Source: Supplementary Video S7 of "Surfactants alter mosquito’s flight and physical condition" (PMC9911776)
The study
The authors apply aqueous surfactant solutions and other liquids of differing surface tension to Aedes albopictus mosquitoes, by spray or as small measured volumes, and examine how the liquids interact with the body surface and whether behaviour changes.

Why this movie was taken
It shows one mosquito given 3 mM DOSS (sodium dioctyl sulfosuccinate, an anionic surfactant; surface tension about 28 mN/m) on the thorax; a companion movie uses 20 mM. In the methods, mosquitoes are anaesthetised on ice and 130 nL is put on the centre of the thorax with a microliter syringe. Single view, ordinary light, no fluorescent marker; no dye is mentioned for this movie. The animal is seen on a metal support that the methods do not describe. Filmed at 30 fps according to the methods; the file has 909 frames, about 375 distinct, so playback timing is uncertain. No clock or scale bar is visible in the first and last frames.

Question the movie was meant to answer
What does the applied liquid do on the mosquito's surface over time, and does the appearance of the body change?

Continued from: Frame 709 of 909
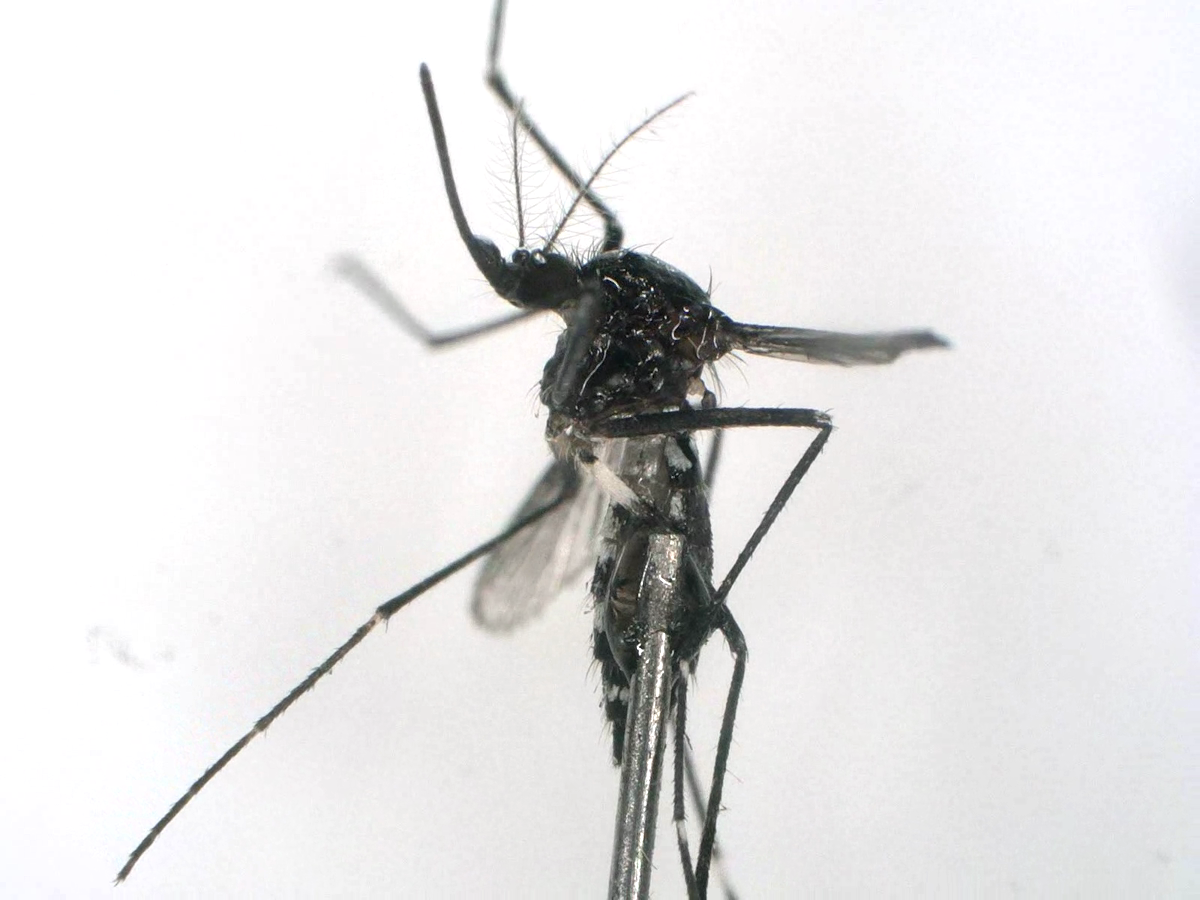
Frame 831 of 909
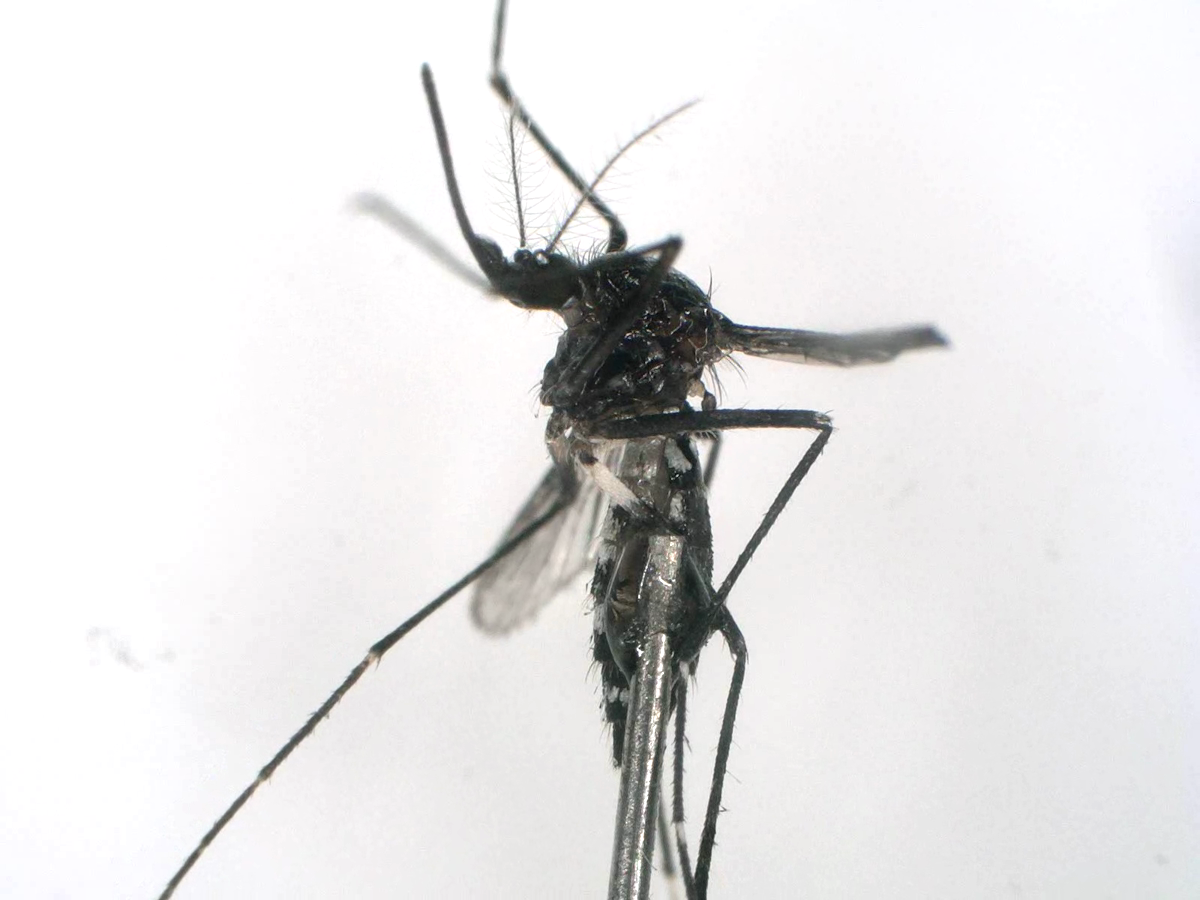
The mosquito interrupts its slow drift with another brief reposition, so the burst-and-pause pattern persists. The freed leg's outer part first sinks away from the proboscis, then rises again, a reversal that passive sagging alone does not readily explain. The underside leg then drops a step. Next the freed leg swings back, carrying its knee from beside the head to above the front of the back, with its femur now across the wetted side. Afterward its outer part slowly lowers again and the underside leg creeps up. Motor control probably still works, though weaker or sparser activity cannot be excluded.

Highlights on the thoracic side become fewer and duller, and surface relief shows more clearly. This fits further thinning of the film by evaporation, drainage or uptake into the coat, although the leg now hides part of it. The lost bright patches have not returned, so scales probably remain wet or matted. The wing stays lifted and narrow, and abdominal patches stay white.

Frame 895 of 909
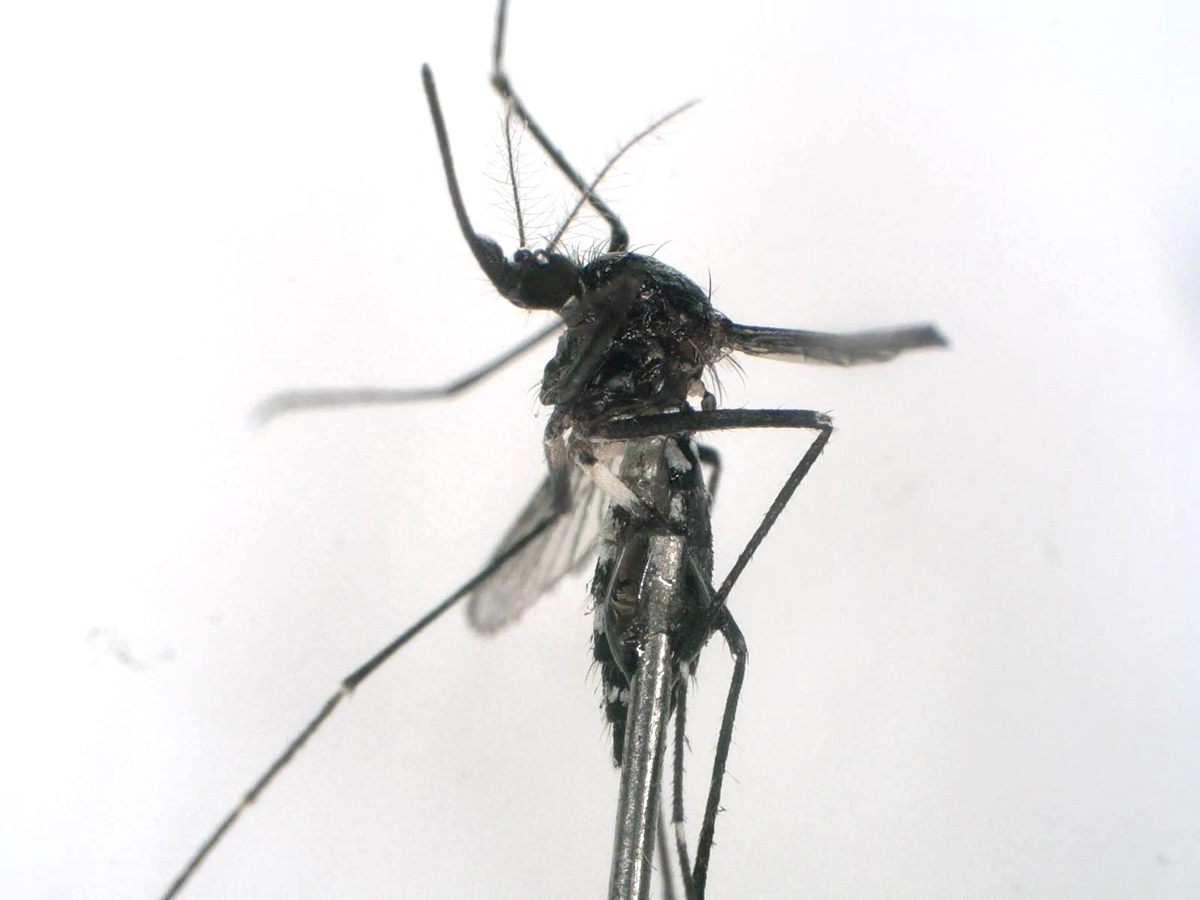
The mosquito makes another coordinated leg movement and then returns to slow adjustment, so its motor system is still producing bursts this late after DOSS. The freed leg's outer part first sinks gradually. The leg then flicks up and back before swinging quickly to the front of the thorax, its outer part blurring past the head and then extending forward beneath it. In the same burst the underside leg bends into a new posture, and another leg shows briefly beside the abdomen. Afterward the freed leg's knee creeps back up across the thoracic side, retracing part of its swing. Slow motor neurons probably drive this, though elastic recoil could contribute. There is no knockdown, but mild weakness cannot be excluded.

With the leg out of the way, the back shows fine surface texture and separate bristles where a smooth cap lay, supporting film thinning by evaporation, drainage or uptake. The side stays dark without its bright patches, so scales are probably still wet, matted or coated with surfactant residue. The nearer wing stays lifted and narrow, and leg-base and abdominal patches stay white.

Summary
The mosquito's scales and bristles normally hold air, which scatters light and keeps water off the cuticle. At 3 mM, DOSS wets this coat. Times assume 30 fps and are nominal. Before dosing the animal already kicked and gave short bursts of wingbeats (frames 27 and 97–101, about 1 and 3 s). Needle contact brought more wing blur (frames 133–147). Liquid showed at the needle by about frame 150 (5 s), and the back darkened over the next second. White patches on the rear of the thoracic side vanished at about frames 213–217 (7 s); those toward the neck faded by about frame 321 (11 s), as the needle left. Liquid bridged needle, cuticle and one raised leg until then, and a smooth cap remained (frame 409, 14 s). The raised leg left the wet wing root by frame 621 (21 s), exposing a dark side. The film then appeared to thin, and texture returned to the back by frame 895 (30 s). After the needle left, bursts of leg movement alternated with slow drift, without knockdown. No multi-frame wing flutter was found after frame 169, only isolated wing excursions.

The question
The movie partly answers it. The liquid wets and spreads over the thorax instead of beading, bridges neighbouring surfaces, then settles into a film that seems to thin (frames 217, 263, 409, 895). The body's appearance does change: white patches on the thoracic side in frame 1 are largely lost by frame 321 and have not returned by frame 895, while white scales on the leg base and abdomen persist. Replacement of air by liquid is the likely cause, but scale loss or matting is possible. Spiracle entry, the delivered volume and the final fate of the liquid cannot be seen. With one animal and no water control here, the effect cannot be assigned to DOSS alone.

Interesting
First, wing flutter bursts occur before and just as wetting starts (last at frames 167–169) and are not seen afterward, while the nearer wing becomes narrow and ragged (frames 217, 297, 895). The far wing still shows a broad blade (frames 625, 895). Wet folding or clinging could impair beating, but removal of the needle stimulus, fatigue, viewing angle and hinge posture also matter, and every second frame was examined. Confidence is moderate for the pattern and low for the cause. Film both wings at high speed, with water and needle-touch controls, then test tethered flight.

Second, the raised leg's inner part stayed along the wet thorax while its outer segments moved, then came away (frames 461–621). Capillary holding that muscle can overcome is possible, but the same leg rested in this pose when dry (frames 1 and 75), so active bracing is at least as likely. Confidence is low. Repeat with dead or deeply anaesthetised animals and measure detachment force.

Third, the side stays dark as the film thins, yet leg-base and abdominal scales stay white. Persistent wetting or residue might leave the coat wettable, with joints, scale type or limited volume restricting spread. In the companion movie of another mosquito, presumably the 20 mM dose, the abdominal bands also darken. Confidence is moderate for the pattern and low for the cause. Image after full drying, inspect scales by electron microscopy, and apply a second water drop.

